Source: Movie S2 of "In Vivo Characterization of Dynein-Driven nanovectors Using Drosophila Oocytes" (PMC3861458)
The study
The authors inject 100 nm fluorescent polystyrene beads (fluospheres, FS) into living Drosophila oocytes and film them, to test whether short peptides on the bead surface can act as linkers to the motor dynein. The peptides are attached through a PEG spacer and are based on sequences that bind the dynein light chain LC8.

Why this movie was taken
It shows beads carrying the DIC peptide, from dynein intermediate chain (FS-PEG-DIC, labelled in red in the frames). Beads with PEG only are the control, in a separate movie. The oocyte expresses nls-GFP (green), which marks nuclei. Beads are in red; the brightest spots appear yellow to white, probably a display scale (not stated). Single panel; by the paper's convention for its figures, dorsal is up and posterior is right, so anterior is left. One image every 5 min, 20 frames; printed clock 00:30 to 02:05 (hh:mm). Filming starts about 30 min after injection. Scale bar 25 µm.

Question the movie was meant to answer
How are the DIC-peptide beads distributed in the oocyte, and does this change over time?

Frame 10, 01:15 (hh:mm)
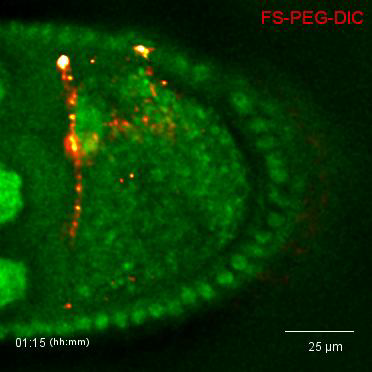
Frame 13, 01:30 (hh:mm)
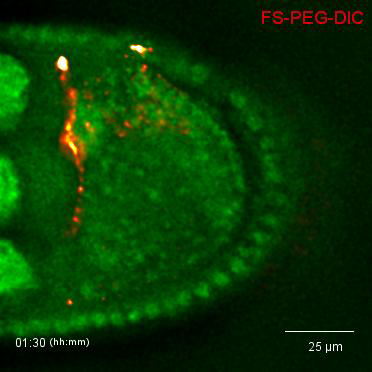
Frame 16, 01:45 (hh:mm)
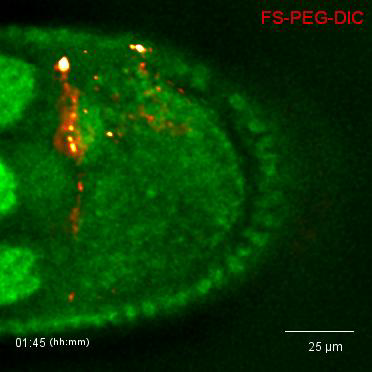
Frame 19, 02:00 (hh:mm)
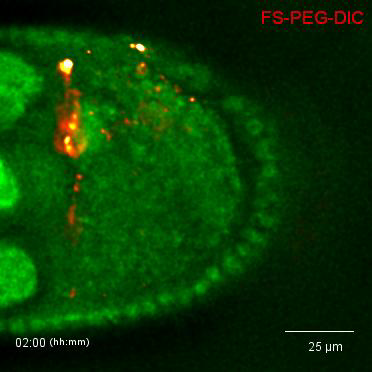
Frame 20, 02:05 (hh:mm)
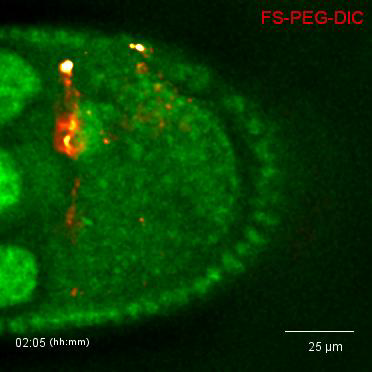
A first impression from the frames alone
The perinuclear sheet has two near-parallel edges and ends ventrally in a hollow ring. Seen: from about 01:35 the single streak splits into a bright oocyte-side edge and a fainter nurse-cell-side edge. By 01:55 these join dorsally, enclosing a dimmer interior. At 02:00-02:05 the ventral end curls into a ring with a dark centre. A solid aggregate would not look hollow. Inference: beads may coat a surface, such as the rim of a ring canal or a pocket of oocyte membrane pushed between nurse cells, or an obliquely cut anterior cortex. They could also line the front of the nuclear envelope. Established: the oocyte connects to nurse cells through several anterior ring canals, and the dynein supply route runs through them. Plane drift is strong here, since the oocyte nucleus loses contrast and nurse-cell nuclei enter.

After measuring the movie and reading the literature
Bead layer splits near a nurse-cell junction
In one oocyte, the thin line of dynein-peptide beads along the front margin widens late in the movie into a two-edged, partly hollow patch next to the nucleus, perhaps because the shifting focal plane cuts a curved bead-coated surface obliquely; the cause was not tested.

What cannot be settled comes first: this movie has no membrane marker and no z-stack, so the cause of the shape is untested, and the shape itself was seen in one oocyte.

Beads carrying a dynein-linking peptide collect along the front margin of the oocyte, where microtubule minus ends lie. Here the collection starts as a thin line and ends as a broad patch beside the oocyte nucleus. The first reader saw two near-parallel edges and a hollow ring.

The two edges are real. In 6 of 6 frames from 01:40 a nurse-cell-side peak stands 3-4 µm in front of the oocyte-side peak. Enclosed dim pits, at most 18.5 grey levels deep in frames 10-13, reach 39-58 in frames 14-18. The change starts earlier than stated: a forward bulge is present by 01:15 and reaches about 7 µm by 01:35. The terminal ring is not secure. Its dark centre is a different, small pit about 1.4 µm wide, close to the earlier-frame level at 02:00.

What makes the edges? The section changes strongly in depth: nurse-nuclear area at the left rises more than fourfold and the oocyte nucleus section shrinks, without lateral drift. The bulge lies near the point where a dim groove between nurse cells meets the oocyte in frames 10-15. A two-edged profile exists early at the ventral end of the line, and the paper's Fig 3d, one other oocyte with these beads, shows a split line near a nurse-cell boundary. I favour, at about 55%, a curved bead-coated cortex cut obliquely.

Some measurements speak against this. The groove trace is inconsistent in frames 16-20, when the edges are clearest, and the edges run for about 20 µm. Movie S3, the other DIC movie, compacts from a crescent to a solid ball and shows no second edge. Red signal rises beside the nucleus as it falls ventrally. Real compaction therefore remains a serious rival. A ring canal or envelope lining is less likely but not excluded.

None of the five other movies opened shows the second edge. PEG-only beads form no front layer in S1, though the oocyte nucleus is out of plane there.

The paper reports anterior and perinuclear accumulation, not this shape; Fig 3d shows a split without comment. Anterior anchoring of dynein-delivered cargo is known from bicoid mRNA. What is left as new is a measured description, and a caution that late growth of the perinuclear signal in this movie may partly reflect the section.

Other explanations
1. Real compaction or remodelling of the bead layer in front of the nucleus: about 28%. For: S3 crescent becomes two masses, then one ball (area above threshold 835 to 416 px); perinuclear red rises and ventral red falls here. Against: S3 has no nurse-side edge and ends solid; the depth change alone could move these sums. Test needed: z-stack time series; cannot be run.
2. Ring-canal rim or plug: about 7%. Against: the final hole is about 1.4 µm and transient. No actin marker and no canal diameter was obtained, so this is not excluded; an en-face view here would be unusual (inference).
3. Beads lining the nuclear envelope: about 5%. For: Fig 5c and S10 show envelope clumps with BS69 (another peptide). Against: the new edge lies on the nurse-cell side, away from the green nucleus. No envelope marker in S2.
4. Deconvolution, blur or display artefact: about 5%, higher for the pits of frames 19-20. Whether S2 was deconvolved is not stated. Against for the edges: they persist over six frames.

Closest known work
Nearest: PMC3861458 itself (opened): same beads and same anterior/perinuclear layer; Fig 3d shows a split layer without comment. Left as new: only the measured description of the split over time in S2.
PMC5125753 (opened, passages): bicoid mRNA anchored at the anterior oocyte cortex at stage 9 after dynein-mediated transport; anterior ring to central disc at stage 10b; cites gurken mRNA anchored by static dynein. Same: dynein-delivered cargo at the anterior cortex. Differs: native RNA, no two-edged sheet in the passages read.
PMC8896832 (opened, passages): four ring canals join nurse cells to the oocyte; 40 nm particles move in a dynein-dependent way. Differs: no particle coat or ring at a canal in the passages read.
PMC2980492, PMC4943857, PMC8106954: abstracts only.

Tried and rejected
Rejected: repeated frames or lateral drift; one persistent hollow ring, since pits in frames 14-18 and 19-20 lie at different places. Made less likely but not excluded: ring canal, envelope lining. Went against my reading: groove trace inconsistent in frames 7-9 and 16-20; edges longer than one groove; no split in S3. In the chord measure rows spoiled by detached beads or by a missing streak (for example frame 12 y=110, frame 16 y=110, frame 18 y=164, frame 20 y=170) were not used, and the chord end points shift by a few px between frames. Movies S5, S6, S7 and S9 not opened (five-movie limit).

